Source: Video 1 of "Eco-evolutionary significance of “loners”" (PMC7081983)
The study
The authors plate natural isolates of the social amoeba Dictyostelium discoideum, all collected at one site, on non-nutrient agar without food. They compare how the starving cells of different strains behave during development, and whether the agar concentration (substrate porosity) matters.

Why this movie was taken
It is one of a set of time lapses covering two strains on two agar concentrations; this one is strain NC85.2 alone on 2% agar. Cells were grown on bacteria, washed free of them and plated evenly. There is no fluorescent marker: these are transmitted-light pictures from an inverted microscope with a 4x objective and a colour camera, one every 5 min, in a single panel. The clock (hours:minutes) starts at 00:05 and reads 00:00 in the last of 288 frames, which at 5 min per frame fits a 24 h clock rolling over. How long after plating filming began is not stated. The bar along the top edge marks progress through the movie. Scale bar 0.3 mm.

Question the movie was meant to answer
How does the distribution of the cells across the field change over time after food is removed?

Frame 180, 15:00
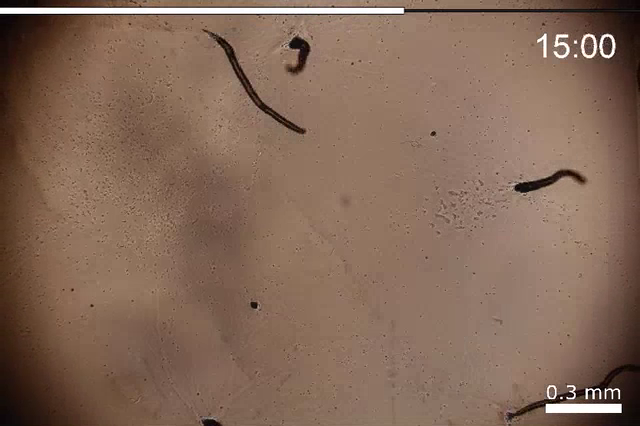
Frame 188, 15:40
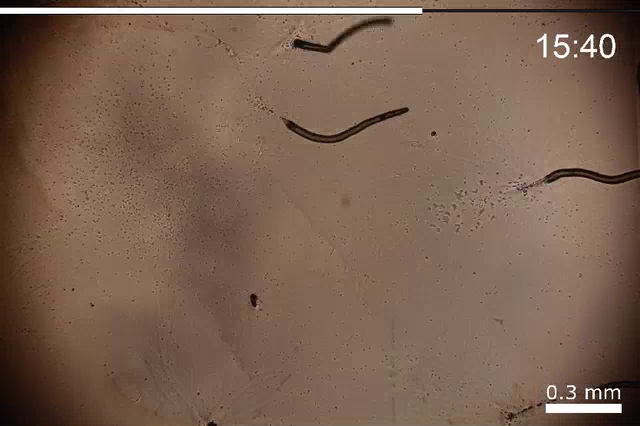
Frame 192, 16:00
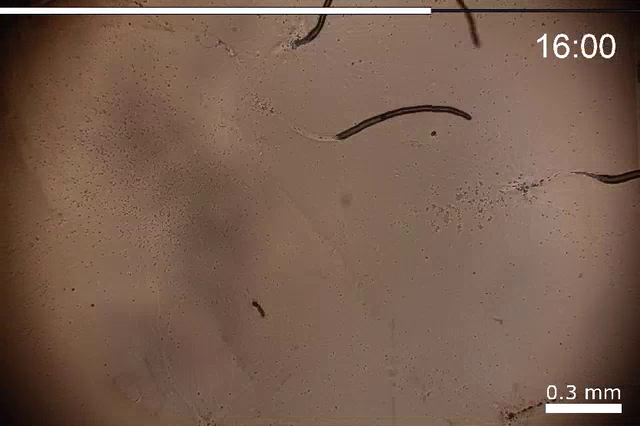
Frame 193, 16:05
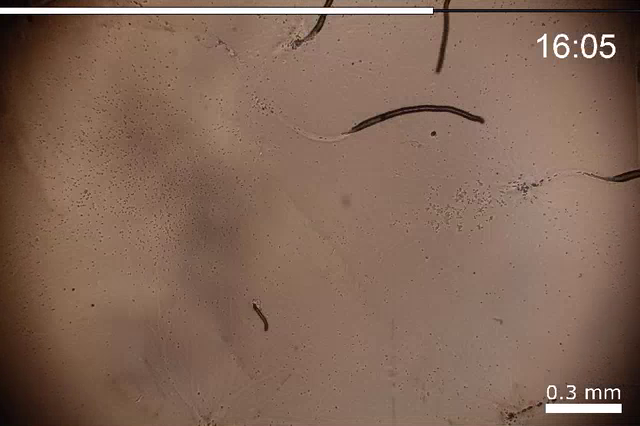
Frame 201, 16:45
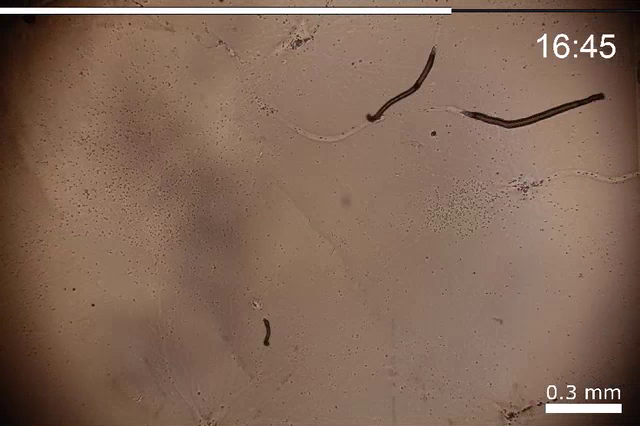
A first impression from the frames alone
Stream cells go through an abortive local regrouping, then dissolve to singles and disperse for hours. Frames: by 13:00 the stream turns granular next to the mound while its distal trunk is still intact. At 13:45 a mesh of small grains lies there. At 15:00-15:40 the grains have gathered into small clumps. By 16:25 these are single-cell grains, and the patch then widens without regrouping. The order single, clump, single suggests a failed second aggregation and not just slow decay. The last change comes as the slug from this mound leaves the field. Known: streams can break up, and secreted counting factor promotes this in laboratory strains, but the pieces usually form smaller mounds. Inference: these cells lost adhesion or cAMP responsiveness after the aggregate left, making recruited cells into loners late and reversibly. Breakage beside the mound also suggests a signal or adhesion fault there, not a fading stream tail.

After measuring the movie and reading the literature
One failed stream clumps, then scatters as cells
In one event in one movie, a piece of slime-mould cell stream that failed to join its mound opened into a mesh, drew together into small clumps, then within about an hour fell apart into single cells that spread out and did not regroup by the end of filming; the cause is untested.

This is one event in one movie, and its cause was not tested: there is no cell tracking, no adhesion or cAMP readout, and no second event with a different timing.

Streams normally deliver their cells to the mound. Beside the right-hand mound of NC85.2 on 2% agar, the stream sheet becomes granular at about 12:45-13:05 while a smooth trunk still lies farther out. The trunk is drawn in and loses its smoothness at about 13:20-13:30, stranding a patch of about 0.3 mm on a thin neck.

The first reader saw single, clump, single. The first stage needs correcting: the early grains form a connected mesh, not resolved cells. Core peaks then fall from about 120 to 67 between frames 164 and 184 while large objects rise from 3 to about 10, although the half nearest the mound does not show this cleanly. From about frame 190 the clumps crumble; by frame 200 there are 169 peaks and 2 large objects. Surrounding counts do not fall, and dark area, apart from a dip at frame 192, is about the same before and after, so the singles probably came from the clumps. They thin out at the centre and appear farther away, though other loners add to the outer counts. No regrouping is seen by the end. Drift, repeated frames and focus do not explain this.

Dissolution starts within roughly 5-25 minutes of the slug's base leaving the mound site. An internal clock, a moisture change or a second slug passing above the patch would look the same.

No full repeat was found in 5 other movies. Other streams in the field drain without such a patch. S2-S4 show no equivalent at the intervals viewed, and the S5-S6 close-ups cannot test it. The one detached stream piece followed in S3, another strain, rounds up and fruits.

The source passages read do not report it: loners are cells left without a quorum before moving, and the movies supply radial loner cover. Fig 1A shows clustered loners, but no time course. The nearest other paper opened states that non-aggregating cells do not originate from slugs. I found no report of a stranded wild-type stream clumping and then dispersing without food, in a limited open-access search.

What is new is narrow: in this event, some cells that would be counted as loners had already been in a stream. How many loners arise this way is unknown.

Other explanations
1. Timed loss of cohesion unrelated to the slug, about 45% as trigger: fits. Left-field loners show no clear step, but were mostly single already; the mid-field rise at the same time is unresolved.
2. Departure of the parent slug removes a holding signal, about 20%: timing fits, n=1.
3. Moisture, slime or substrate change, or a second slug that crosses above the patch at about the same time (supplied 15:40-16:05 frames), about 25% together: not excluded.
4. Passive fragmentation of a stretched stream without true regrouping, about 30% for the mesh-to-clump step: the near half's peak counts do not fall cleanly. Against: large objects rise from 3 to about 10 while core peaks halve. Peaks merging inside thicker clumps could exaggerate this.
5. Focus or compression artefact, about 3%: blocks exist, but the change spans over 20 frames and neighbouring cells stay resolved.
6. Singles immigrated, about 5%: ring counts do not fall during dissolution.

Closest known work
Nearest opened: PMC7081983 (passages): same movie; loners arise before recruitment. What is left as new: cells that had already been in a stream end as scattered singles, after a clump stage, in 1 event.
PMC4184345 (opened by keyword only): counts non-aggregating cells by time lapse, says they do not originate from slugs, and separates them from cells of artificially disaggregated slugs. Differs: here a stream remnant comes apart without experimental disaggregation or refeeding.
Search abstracts only, not opened: PMC6592521 (tert knockouts, large irregular streams); PMC7190356 (dedifferentiation of developing cells); PMC10985001 (de-commitment by refeeding); PMC5821085 and PMC4010531 (AprA chemorepulsion disperses cells).
Counting-factor stream break-up is recalled from memory; the primary papers were not returned by my search, so their fragment fates were not checked.

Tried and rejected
Dissolution spreading outward from the mound site: suggested by a check (188-192), but far-half peaks rise no later than near-half peaks; rejected.
Second event right of the mound (stream fragment at 151-153): counts about 23, 12, 22, too few and in the dark vignette; not counted.
Field-wide de-clumping: no clear step in left loners; mid-field rise of 13 to about 25 coincides with a slug entering the box and is unresolved.
Bottom-stream counts: contaminated by streams and the small slug.
Other S1 streams (top and bottom mounds) drained with at most scattered grains at their tips.

